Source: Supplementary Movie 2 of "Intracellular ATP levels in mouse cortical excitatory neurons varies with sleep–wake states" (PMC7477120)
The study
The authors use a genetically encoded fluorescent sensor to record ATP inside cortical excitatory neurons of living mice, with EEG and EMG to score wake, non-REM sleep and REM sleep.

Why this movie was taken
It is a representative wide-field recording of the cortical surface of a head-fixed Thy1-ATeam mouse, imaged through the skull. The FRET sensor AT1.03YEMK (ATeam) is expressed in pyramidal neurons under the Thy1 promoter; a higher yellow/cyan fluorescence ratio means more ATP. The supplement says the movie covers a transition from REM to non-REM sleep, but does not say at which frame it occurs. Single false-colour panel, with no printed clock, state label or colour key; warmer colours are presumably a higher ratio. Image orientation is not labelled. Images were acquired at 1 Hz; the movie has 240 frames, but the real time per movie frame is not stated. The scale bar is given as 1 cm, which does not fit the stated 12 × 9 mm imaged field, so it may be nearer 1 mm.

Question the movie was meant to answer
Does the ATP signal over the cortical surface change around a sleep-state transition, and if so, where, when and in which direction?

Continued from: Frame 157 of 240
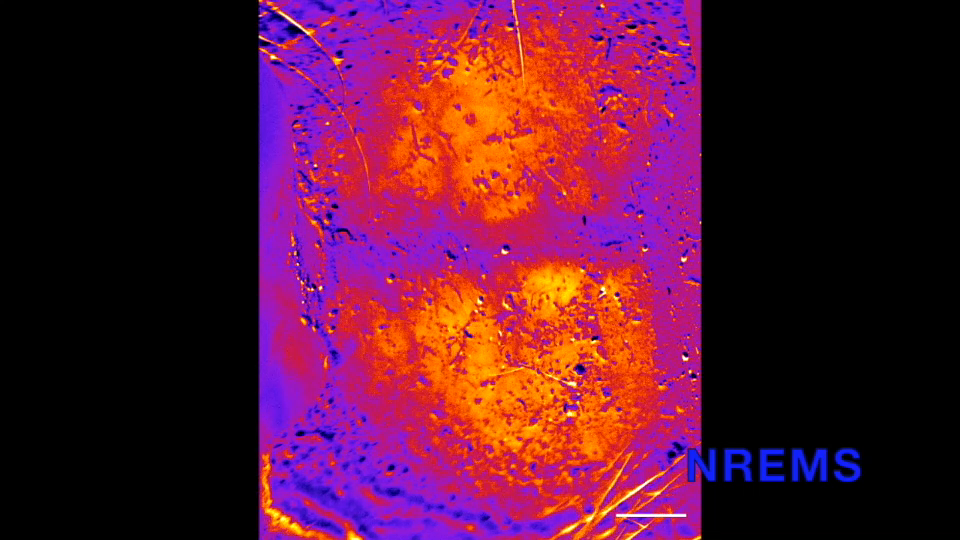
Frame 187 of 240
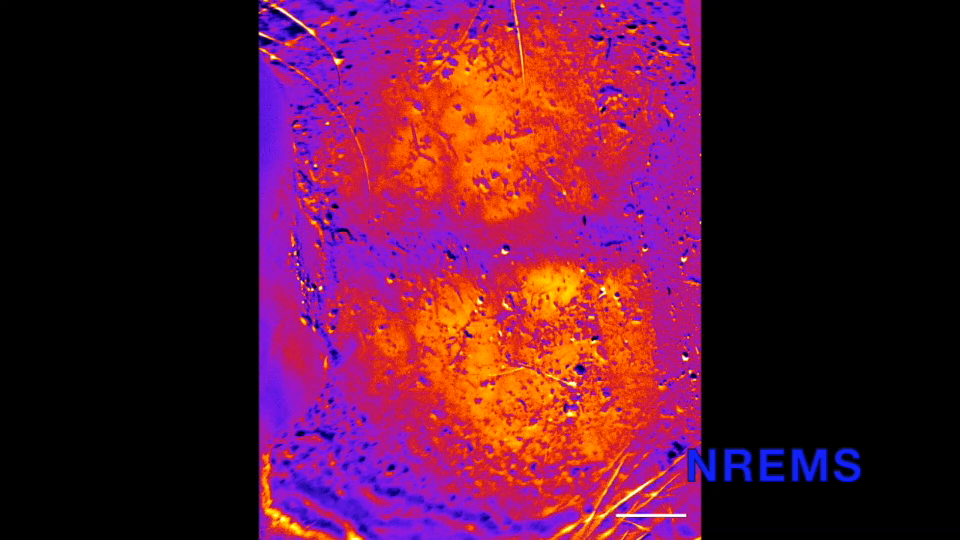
The pyramidal neurons return to near their opening ATP level and stay close to it, apart from one more short, shared surge. After the previous event the ratio settles at its opening level within about a frame. Near frame 171 both hemispheres, with the bright patch beside the midline, rise together to some eight times the earlier scatter and fall back within a few frames. The signal then rests slightly higher, has a small peak near frame 185, and is back near its opening level at the end.

The repeated pattern, a steady level broken by brief two-sided rises, suggests recurrent brain-wide events during non-REM sleep rather than slow repayment of the REM deficit. Fluctuating arousal tone, with noradrenaline waxing and waning, is a likely driver, and it would alter both neuronal metabolism and vessel diameter. Between events, demand and oxidative supply have probably settled together at the non-REM rate, leaving the pool constant while turnover continues. The midline band rising weakly with each event leaves a blood-volume contribution possible.

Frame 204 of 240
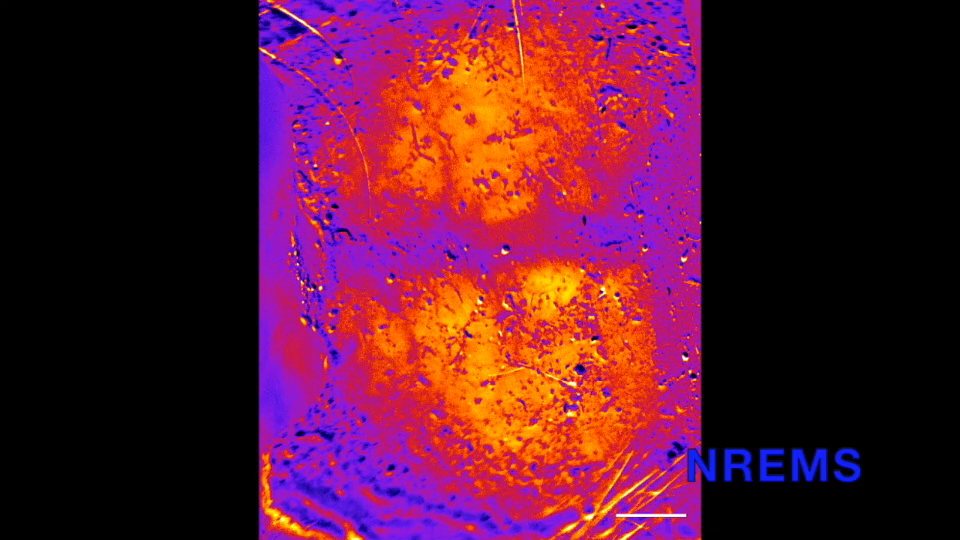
The pyramidal neurons pass through a run of shared ATP-signal rises that grow as scored non-REM sleep continues. From the opening level the ratio lifts near frame 192, peaks near 196, dips, peaks again near 201, and reaches its highest point of the run at the end, about nine times the earlier scatter above where the movie began. Both hemispheres rise almost equally, and the bright patch beside the midline takes part.

The rise is therefore real and brain-wide, but it comes as a series of brief events, not as a gradual accumulation. If it is ATP, synthesis is repeatedly running ahead of use, perhaps as arousal-related transmitters promote astrocytic lactate supply. The midline band moves in step but by only about two thirds as much as the cortex, so a fall in blood volume with each event remains possible. Earlier surges of this kind collapsed within a few frames, so this one need not be a lasting gain.

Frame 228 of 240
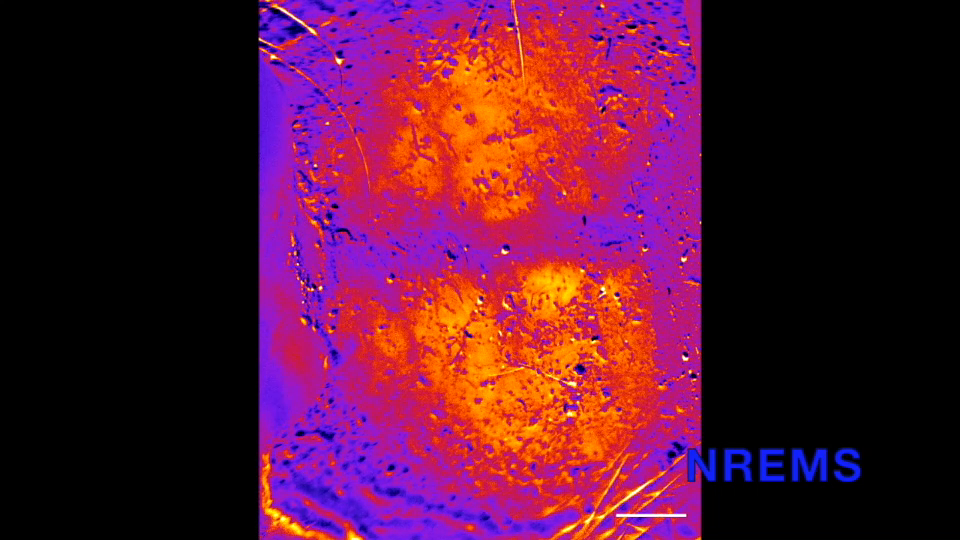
The pyramidal neurons do not hold the surge that peaked around frames 204 and 205. Most of the excess disappears within two or three frames, in both hemispheres alike. The ratio then stays slightly above its opening level for about twenty frames and returns to it in the last two. The bright patch beside the midline follows the same course.

The mouse is still scored in non-REM sleep, so the surge and its loss both occurred within one state. The fast part resembles the earlier brief events and is too quick to be a slow metabolic recovery. The small, longer-lasting excess might be a modest ATP surplus, but the surround beside the cortex has also drifted slightly upward during non-REM sleep, so a little of it could be instrumental.

The deficit during REM remains a different kind of change: it lasted some sixty frames, developed in order along the cortex and followed the scored state. The non-REM surges probably report fluctuating arousal or blood volume around a balance that is otherwise stable.

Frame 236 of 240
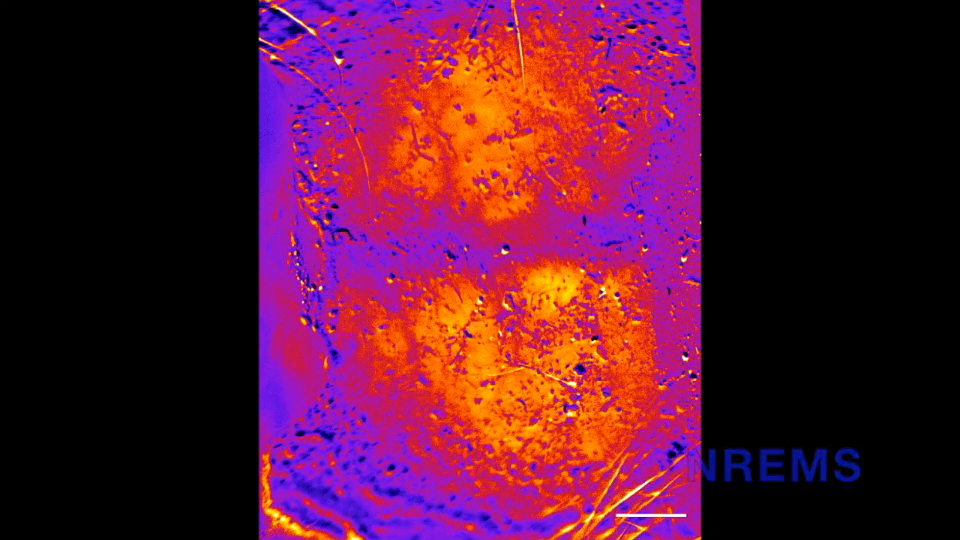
The pyramidal neurons hold their ATP close to the opening level through these last frames of scored non-REM sleep. Both hemispheres keep the same high-ratio territories, including the bright patch beside the midline, with a slight lift at the end that is small beside the earlier surges. Without such an event, use and synthesis look well matched.

The NREMS caption fades as earlier captions did before a state change, but with the recording nearly over it may simply be closing, so I would not infer that the mouse is waking or re-entering REM. The best-supported response remains the long deficit during REM, which began in one end of the cortex as the REMS label appeared and reversed steeply before that label faded. Demand outrunning supply would explain it, and so could reduced ATP synthesis. Deciding between these and a blood-volume effect would need directly excited yellow fluorescence as a haemodynamic control, or an ATP-insensitive version of the sensor.

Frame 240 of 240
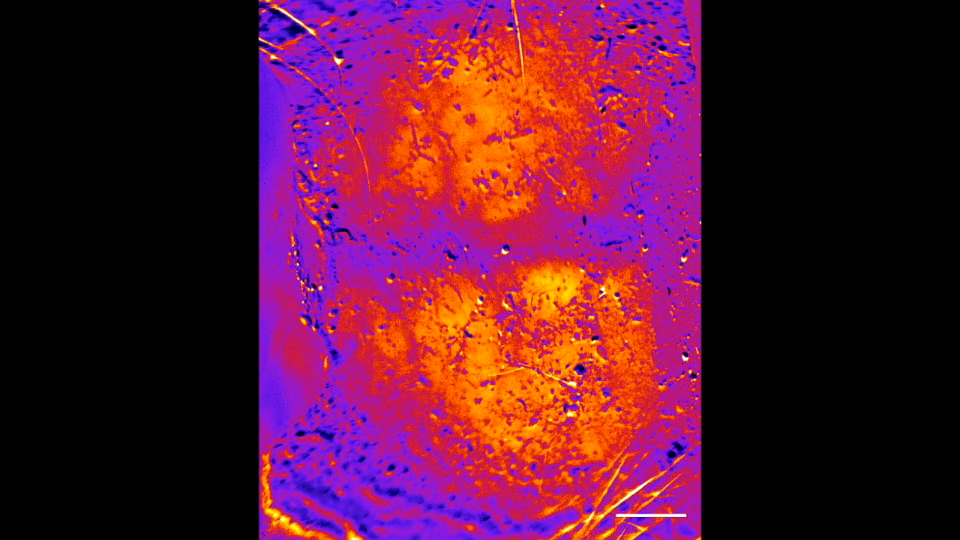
The pyramidal neurons end the recording with their ATP close to the opening non-REM level. Both hemispheres keep the same high-ratio territories, including the bright patch beside the midline, and the small differences stay within ordinary scatter. Synthesis and use therefore remain nearly matched over these last frames. The NREMS caption fades out completely with no successor, so the movie closes without showing whether the mouse stays in non-REM sleep.

Across the whole movie, the main change is the REM deficit: it began at the probably rear end of the cortex as REM was labelled, spread forward, bottomed near frame 85, and was reversed within about fifteen frames, before the second NREMS label. A slight overshoot and several brief, two-sided surges followed in non-REM sleep. That sequence fits a brain-wide state in which ATP use outruns synthesis, or synthesis is held back, despite the higher blood flow generally seen in REM. Changes in blood volume or pH remain possible contributors, and a single episode cannot separate them.

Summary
Cortical pyramidal neurons spend ATP mostly on ion pumping and replace it by respiration and glycolysis, so ATeam reports the balance between use and synthesis, pooled over many cells. Times are frame numbers because the real interval is not given. The mouse begins in labelled non-REM sleep with a steady, patchy ratio. As the REMS label appears (frame 21), the ratio starts to fall in the bright midline patch and at the broad, probably rear, end of both hemispheres. The fall spreads toward the opposite, probably frontal, end, which joins near frame 41. It slows after about frame 60 and bottoms near frame 85, about ten times the opening scatter below baseline. From frame 87 the ratio climbs steeply, regains its opening level by about frames 92 to 102 depending on region, and overshoots it slightly by frame 103, before NREMS fades in from frame 105. In the following non-REM sleep it stays near or slightly above its opening level, broken by brief surges in both hemispheres, chiefly near frames 117, 128, 132, 156, 171, 196 and 205.

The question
Yes, the ATP signal changes around the transitions. It falls during REM sleep and is restored at REM exit, with most of the recovery before the labelled return to non-REM sleep. Frames 10, 41, 85 and 103 show this best. Both hemispheres change together, but not all regions at once: the broad end reaches half its fall near frame 40 and the narrow end about ten frames later, while recovery starts first at the narrow end. The midline patch loses most in absolute terms, though its strong sensor signal may contribute. The paper's companion recordings agree in direction: the ratio falls as REM begins in one and rises as REM gives way to waking in another. Without a colour key the size cannot be given as ATP concentration, and blood volume or pH could contribute.

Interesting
First, recovery begins some 15 frames before the REMS label is gone and is far faster than the fall. A demand that switches off, or a brief arousal at the end of REM, could explain it; arteries constrict in such awakenings (PMC9941497), which might also raise the ratio. Confidence is high that the rise leads the label and low about why; aligning traces to raw EEG/EMG would test it.

Second, the fall travels along the cortex. In other mice, blood volume in REM rises at the back about 15 s before the front, and ATP corrected for blood volume and pH still falls, most in retrosplenial and visual cortex (PMC13408869). Those authors doubt that firing alone explains the loss and suggest less astrocytic supply or mitochondrial synthesis as well. Confidence is high in the order and low in whether ATP or blood sets it here; a directly excited yellow channel with an atlas would test it.

Third, brief surges, some nearly as large as the REM deficit, recur in non-REM sleep and are almost identical in both hemispheres. Micro-arousals could raise ATP, constrict vessels, or both. Confidence is high that the surges are shared and low about their cause; EMG, pupil or noradrenaline recording with haemoglobin imaging would separate these.

